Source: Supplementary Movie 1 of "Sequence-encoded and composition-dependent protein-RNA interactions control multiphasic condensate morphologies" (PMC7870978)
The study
The authors mix purified components in a test tube, with no cells, to study liquid droplets (condensates) made from a prion-like polypeptide (PLP, from the protein FUS), an arginine-rich polypeptide (RRP, the FUS RGG3 domain) and RNA. They ask how protein-protein and protein-RNA interactions set droplet composition and organisation.

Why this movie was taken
PLP-RRP droplets were formed at a PLP concentration below that at which PLP forms droplets alone. During confocal imaging, a small drop (0.7-1 µl) of poly(rU) RNA was added far from the imaged spot; the moment of addition is not marked in the frames supplied. About 1% of each polypeptide is labelled: PLP green (Alexa488), RRP red (Alexa594); overlap looks yellow. The RNA is not described as labelled. Single two-colour merged panel. Buffer: 25 mM Tris-HCl, 150 mM NaCl, 20 mM DTT. Scale bar 20 µm. The printed clock runs 00:00 to 04:57, apparently min:s, one second per frame; the methods state 1.6 s per frame, so true timing is uncertain.

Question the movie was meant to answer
What happens, if anything, to the droplets and the distribution of the two polypeptides after RNA is added?

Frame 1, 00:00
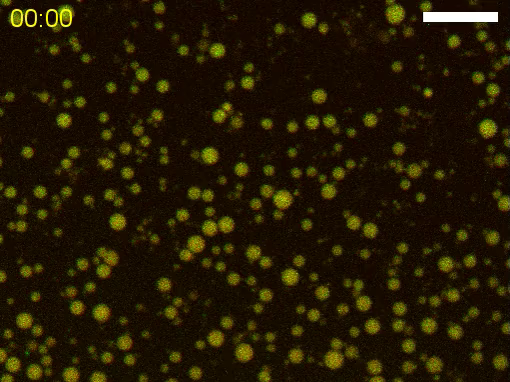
The droplets are condensates of two purified pieces of FUS, held together by many weak, reversible contacts. PLP is rich in tyrosine and RRP in arginine. In other studies of FUS-family proteins, tyrosine-arginine contacts, including cation-π interactions, drive such mixing. Because PLP here is below the concentration at which it condenses alone, the droplets depend on RRP to bridge PLP chains. Poly(rU) is a competitor: its negatively charged phosphates, and probably its bases, can also bind arginine. The experiment therefore asks whether RNA joins the droplets, rearranges them, or draws RRP away from PLP. RNA must diffuse in from a distant drop, so any response should follow its rising local concentration. Since it is unlabelled, its arrival can only be inferred from the polypeptides.

At this moment the PLP-RRP mixture is phase-separated and well mixed. PLP and RRP signals overlap throughout each droplet, with no resolved core or shell; the slight fringes on opposite edges look like a channel offset. Both polypeptides are concentrated inside, against a dim dilute phase. The droplets are round, as surface tension would make a liquid, and reach about 5 µm across. Several neighbours touch without visibly having merged, though one frame cannot show how readily they fuse. Nothing yet indicates an RNA effect.

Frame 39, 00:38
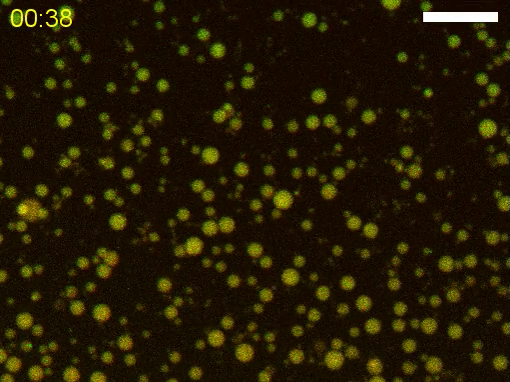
The first sign of RRP leaving the droplets has probably appeared. By 00:38, droplets along the edge of the field bearing the clock and scale bar have shifted toward PLP signal, while those at the opposite edge remain mixed, much as at the start. The droplets keep their size and round outline, so PLP stays condensed for now. A gradient across the field fits RNA diffusing in from one side and binding RRP's arginines, weakening the bridges to PLP. The shift is faint, emerges only late in the interval, and could be partly a change in focus or channel alignment, so later frames must confirm it.

Elsewhere the condensates behave as ordinary liquids. A few close neighbours have been replaced by single, larger round droplets, consistent with coalescence. A large hazy body that appears among smaller droplets by 00:19 and then stays put is probably an out-of-focus droplet settling from above, rather than new RNA-driven condensation.

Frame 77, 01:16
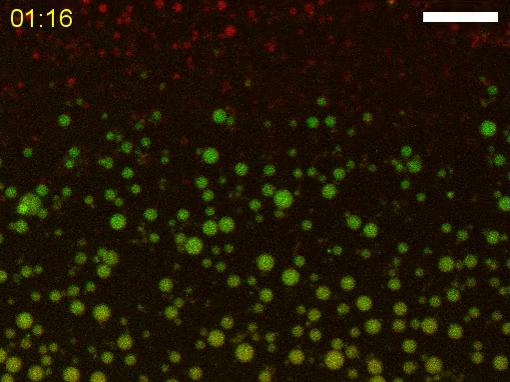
RNA has probably now stripped RRP from droplets across most of the field and begun to draw it into a second kind of condensate, confirming the tentative early shift. Nearest the clock edge, droplets first lose RRP signal while PLP stays condensed. The PLP-rich droplets then shrink and vanish about 20 clock seconds later, and by 01:10 small RRP-rich, PLP-poor bodies are clear there. Because most of these bodies do not sit where the old droplets were, RRP probably leaves and condenses anew with poly(rU), its arginines binding phosphate, though the unlabelled RNA is not seen. Much of the freed RRP is not yet in visible bodies: total RRP signal in the imaged plane has dropped by about 40%, so it is probably dispersed as small complexes or out of focus. PLP, below its own threshold, loses its bridging partner and dissolves.

The sequence sweeps across the field, RRP loss moving at roughly 1.5-2 µm per clock second, so its stages now lie side by side: RRP-rich bodies, a sparse zone, PLP-enriched droplets, then still largely mixed droplets farthest away. That order fits a spreading RNA gradient and argues against focus drift or uniform bleaching. PLP-enriched droplets remain round, and one touching cluster coalesced by 00:51, so they stay liquid while losing RRP.

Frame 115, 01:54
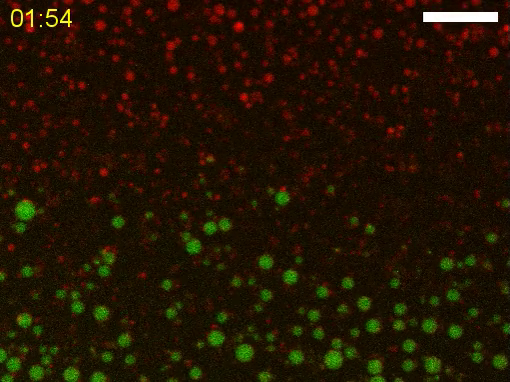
The RNA-driven exchange has now reached the whole field. Droplets farthest from the clock edge, still largely mixed at 01:16, gradually lose most of their RRP signal and become PLP-rich while the larger ones keep their size. Bleaching cannot explain this, because RRP bodies brighten elsewhere over the same period. Behind them, the zone of PLP dissolution advances roughly 25 µm. PLP droplets there shrink in place and small ones disappear before larger neighbours, as expected if PLP escapes through the surface, leaving bridge-poor droplets below saturation.

RRP condenses in the vacated zone as numerous small bodies, while those nearest the clock edge become larger and rounder, probably by adding RRP-RNA and merging. RRP also collects on the surfaces of surviving PLP droplets, often on the side facing the clock edge. The largest PLP droplet carries such a cap from about 01:33. This is opposite to the slight constant channel offset, so the cap is real. It fits RRP condensing where it meets incoming RNA, or RRP bodies sticking there. The two condensates can therefore touch without visibly remixing. The hazy body and an adjoining bright droplet gave way to one round PLP-rich droplet about 7 µm across by 01:18, consistent with settling and fusion.

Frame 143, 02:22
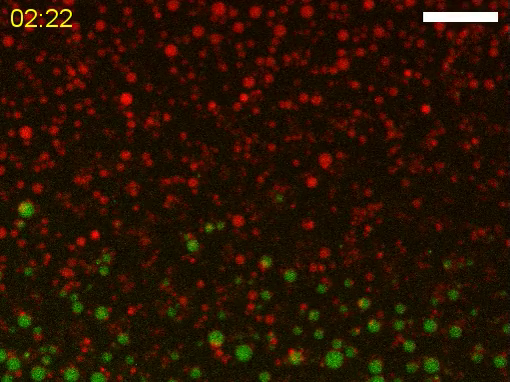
PLP droplets keep dissolving as their RRP bridges are lost, while RRP, probably with poly(rU), builds a growing second population of condensates. Along the dissolution front, PLP droplets shrink in place: the large one near the field's side edge falls from roughly 6 to 4.5 µm across, and a smaller neighbour vanishes. Shrinkage of the large droplet too argues against simple ripening, in which large droplets would grow at small ones' expense. Farthest from the clock edge, the biggest PLP droplets barely change, so the response remains graded.

RRP bodies become brighter, larger and more widespread, now lying among nearly all surviving PLP droplets. One lumpy cluster rounds into a single body between 02:13 and 02:17 on the clock, showing that these condensates are liquid enough to coalesce. More RRP bodies also sit against PLP droplets, some forming persistent one-sided patches. They probably adhere or partly wet the surface without mixing, although overlap in depth could produce some of the apparent mixed signal.

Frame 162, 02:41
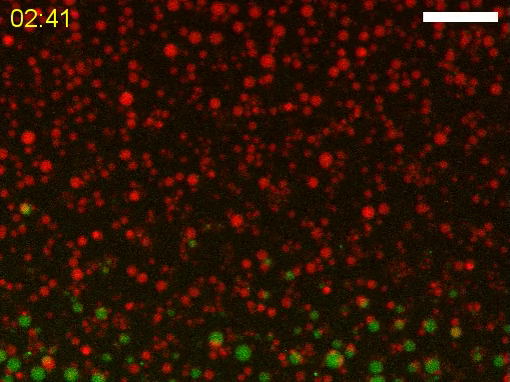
PLP droplets go on dissolving while RRP, probably with RNA, gathers into rounder and brighter condensates, now numerous even beside the PLP droplets farthest from the clock edge. The droplet near the side edge shrinks steadily from about 4.5 to 3 µm, and farther into the field a small PLP pair fades almost to nothing as its neighbour shrinks. The largest droplets at the far edge hardly change, as expected if RNA is lower there and they have more PLP to lose per unit of surface.

RRP's faint, lumpy clusters resolve into discrete round bodies, probably through coalescence and continued uptake, with some settling into focus.

Contacts between the phases also increase. The shrinking side-edge droplet keeps its RRP patch while its PLP part recedes, so the patch is probably a separate phase partly wetting the surface. A large far-edge droplet gains a similar patch. Another PLP droplet turns mixed in signal by about 02:35; an RRP body overlapping it in depth is likelier than true remixing.

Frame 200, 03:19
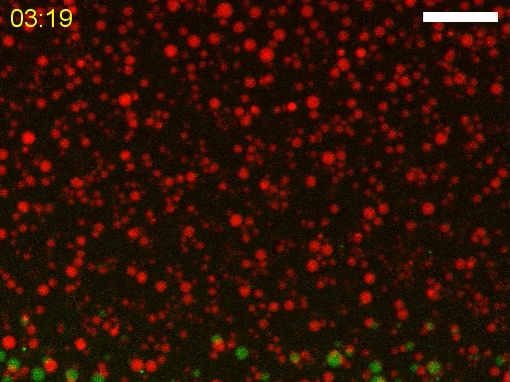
PLP's dissolution now reaches the droplets farthest from the clock edge, as expected if RNA keeps arriving there and removing RRP bridges. Intermediate PLP droplets shrink and fade nearly to nothing, so survivors are mostly confined to a strip roughly 15-20 µm deep. Even the large far-edge droplets, nearly unchanged before, now shrink and dim. The biggest falls from about 5.8 to 4.6 µm across, or roughly half its volume if it stays spherical, while several closer to the field's edge lose less. Their earlier stability was a delay rather than resistance.

The two-phase contacts separate by loss of one partner. The side-edge droplet loses nearly all its remaining PLP by about 03:06, while its RRP patch survives as a round, PLP-poor body. The earlier mixed-looking droplet also gives way to mainly RRP bodies. Both outcomes support separate, touching or overlapping phases: RRP, probably held by RNA, does not need PLP to stay condensed.

RRP bodies remain liquid. About 30 µm in from the clock edge, a neighbouring pair is replaced by one larger round body by 03:06, consistent with coalescence, and larger RRP bodies now sit among the last PLP droplets.

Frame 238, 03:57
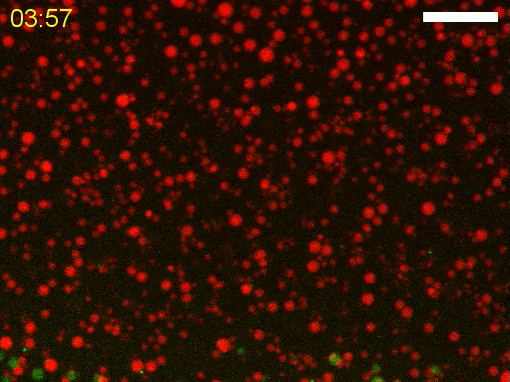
PLP's condensed phase is now close to gone, because even the far-edge droplets have probably lost too much RRP to stay saturated. A droplet of nearly 4 µm shrinks to a faint remnant of about 2 µm, several smaller neighbours vanish, and the largest survivor, still carrying RRP signal, contracts and dims. PLP presumably disperses into the dilute phase. A few tiny PLP specks do not shrink, so they are probably aggregates or surface-bound material rather than liquid droplets.

One far-edge pair shows the two phases acting independently. Its PLP cap recedes from about 03:25 and is essentially gone by 03:57, while its RRP partner joins a neighbouring RRP body to form one larger round condensate. RRP thus fuses with its own kind while losing PLP contact.

Elsewhere, a few lumpy RRP groups round up, again consistent with coalescence, but most larger bodies near the clock edge barely change. RRP condensation there has probably slowed to occasional fusion.

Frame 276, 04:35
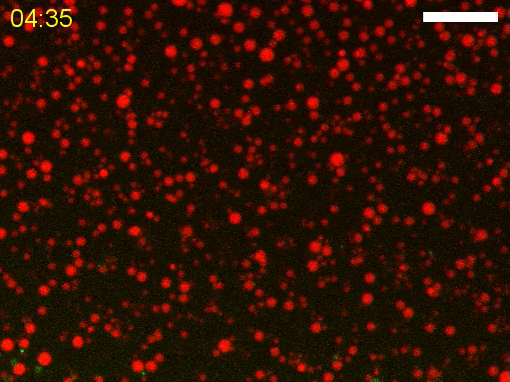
PLP has now lost almost all of its condensed phase, even where RNA presumably arrived last. At the far edge most remaining PLP droplets have faded to small, hazy remnants, but a few persist. Near one far corner, dim round droplets still measure about 2 µm at 04:35, one of them against an RRP body. The largest earlier survivor leaves only a faint smudge beside round RRP bodies, so losing PLP again leaves RRP condensed. The faint PLP haze outside the droplets is higher than at the start, as expected if PLP has dispersed, and stronger toward the far edge. However, a weaker gradient of the same direction was present at 00:00, and the present one does not flatten over this interval. Uneven background, or PLP supplied from beyond the field, therefore explains it better than released PLP evening out. At least two compact PLP specks near that edge outlast most droplets, supporting the idea that they are not liquid.

RRP condensates, probably with poly(rU), are now nearly steady in number and size and change mainly by fusion. In mid-field, a large body and its close neighbour give way to one round condensate about 4 µm across between 04:16 and 04:22, and a far-edge cluster also rounds up. Most others keep their size, so little free RRP probably remains to be recruited.

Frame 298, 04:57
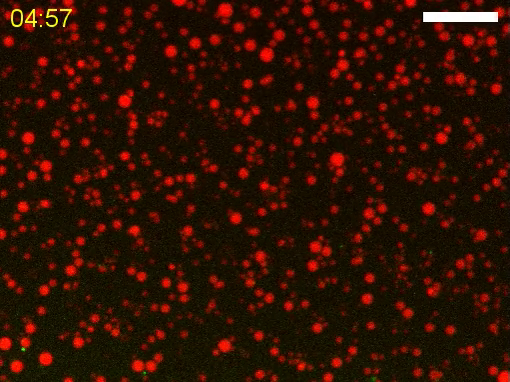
The switch in condensate type is essentially complete: PLP is dispersed, and RRP, probably bound to poly(rU), is held in droplets of its own. The last PLP droplets finish dissolving in these clock seconds. Near one far corner, two remnants about 2 µm across, one touching an RRP body, shrink to almost nothing, and the smudge beside the round RRP bodies also disappears. One PLP droplet cut by the field's edge shrinks to a small patch. Compact PLP specks persist with little change, which again suggests aggregates or surface-stuck material. The dilute phase keeps its faint PLP haze, so PLP has probably stayed in solution below its own threshold.

RRP bodies barely change in number or size, and no clear large fusion occurs. Many apparent neighbours stay distinct over these 22 clock seconds. They may lie at different depths, adhere to the glass or fuse slowly, so the population may still coarsen and need not be at equilibrium.

Overall, the two-phase coexistence was transient. RNA most simply acted by outcompeting PLP for RRP, although RNA within the new condensates remains inferred.

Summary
PLP below its own condensation threshold stays in droplets only while RRP bridges its chains, probably through tyrosine-arginine contacts like those known in FUS (PMC5927716). RNA phosphates can bind the same arginines. At 00:00, PLP and RRP share liquid droplets. From about 00:38, droplets nearest the clock edge begin losing RRP, and this loss crosses the field at roughly 1.5-2 µm per clock second. By 01:16 the stages lie side by side: small RRP bodies, a sparse zone, RRP-depleted PLP droplets, then still largely mixed droplets. This order fits RNA spreading from one side.

By 01:54 the farthest droplets have also lost most of their RRP signal, while PLP droplets behind them shrink in place. RRP, probably with poly(rU), gathers into separate bodies that round up and fuse, and into caps on PLP droplets. At 02:41 RRP bodies lie among and against surviving PLP droplets. PLP is confined to the far edge by 03:57, when about 4% of its initial condensed area remains, and almost wholly dispersed by 04:57, leaving a faint haze in the dilute phase. RRP condensates remain, nearly steady in number and size.

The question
After RNA addition, the mixed droplets lose RRP, PLP dissolves, and RRP forms separate PLP-poor condensates. The movie answers this clearly for the two polypeptides: 00:00 shows mixing, 01:16 the graded transition, 02:41 transient coexistence of two phases, and 04:57 almost only RRP condensates.

It answers the mechanism partly. The simplest reading is that RNA outcompetes PLP for RRP. The paper's Supplementary Movie 2 shows a related outcome: after poly(rU), PLP droplets lose RRP, which gathers on their surfaces, yet the PLP droplets persist to that movie's end. That fits the idea that PLP dissolves here because it is below its own threshold, though Movie 2 stops soon after RRP is lost. RNA is unlabelled, its addition is unmarked, and neither movie shows a buffer-only drop, so its presence in the new condensates and local dilution or flow cannot be judged directly. Brightening RRP bodies argue against simple dilution or bleaching. True rates depend on the uncertain frame interval.

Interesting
PLP droplets keep their size while losing RRP, then shrink. The delay between half-loss of RRP and of PLP grows from about 20 clock seconds near the clock edge to nearly 90 in the far third of the field. RRP may exit faster than PLP, leaving a short-lived, undersaturated droplet; the longer delay could reflect less RNA or more PLP to clear there. The order is clear; the cause is less certain. Calibrated intensities and photobleaching recovery of both polypeptides, with labelled RNA, would test it.

Most RRP bodies form in vacated space rather than replacing old droplets. Between about 00:30 and 01:30, RRP signal in the imaged plane falls by nearly half before recovering, as expected if RRP first forms small dispersed complexes with RNA and then nucleates afresh. Some also appears at PLP surfaces, so both routes may operate, and bodies could drift or settle in. Labelled RNA and fast volumetric imaging would show where they start.

RRP sits one-sidedly against PLP droplets, at first often on the side facing the clock edge, and survives PLP's loss. The early bias suggests condensation where RRP meets incoming RNA; partial wetting by two immiscible phases is also plausible, and overlap in depth could mimic some contacts. Three-dimensional imaging with channel alignment, using PLP above its threshold to keep both phases stable, would allow contact angles to be measured.

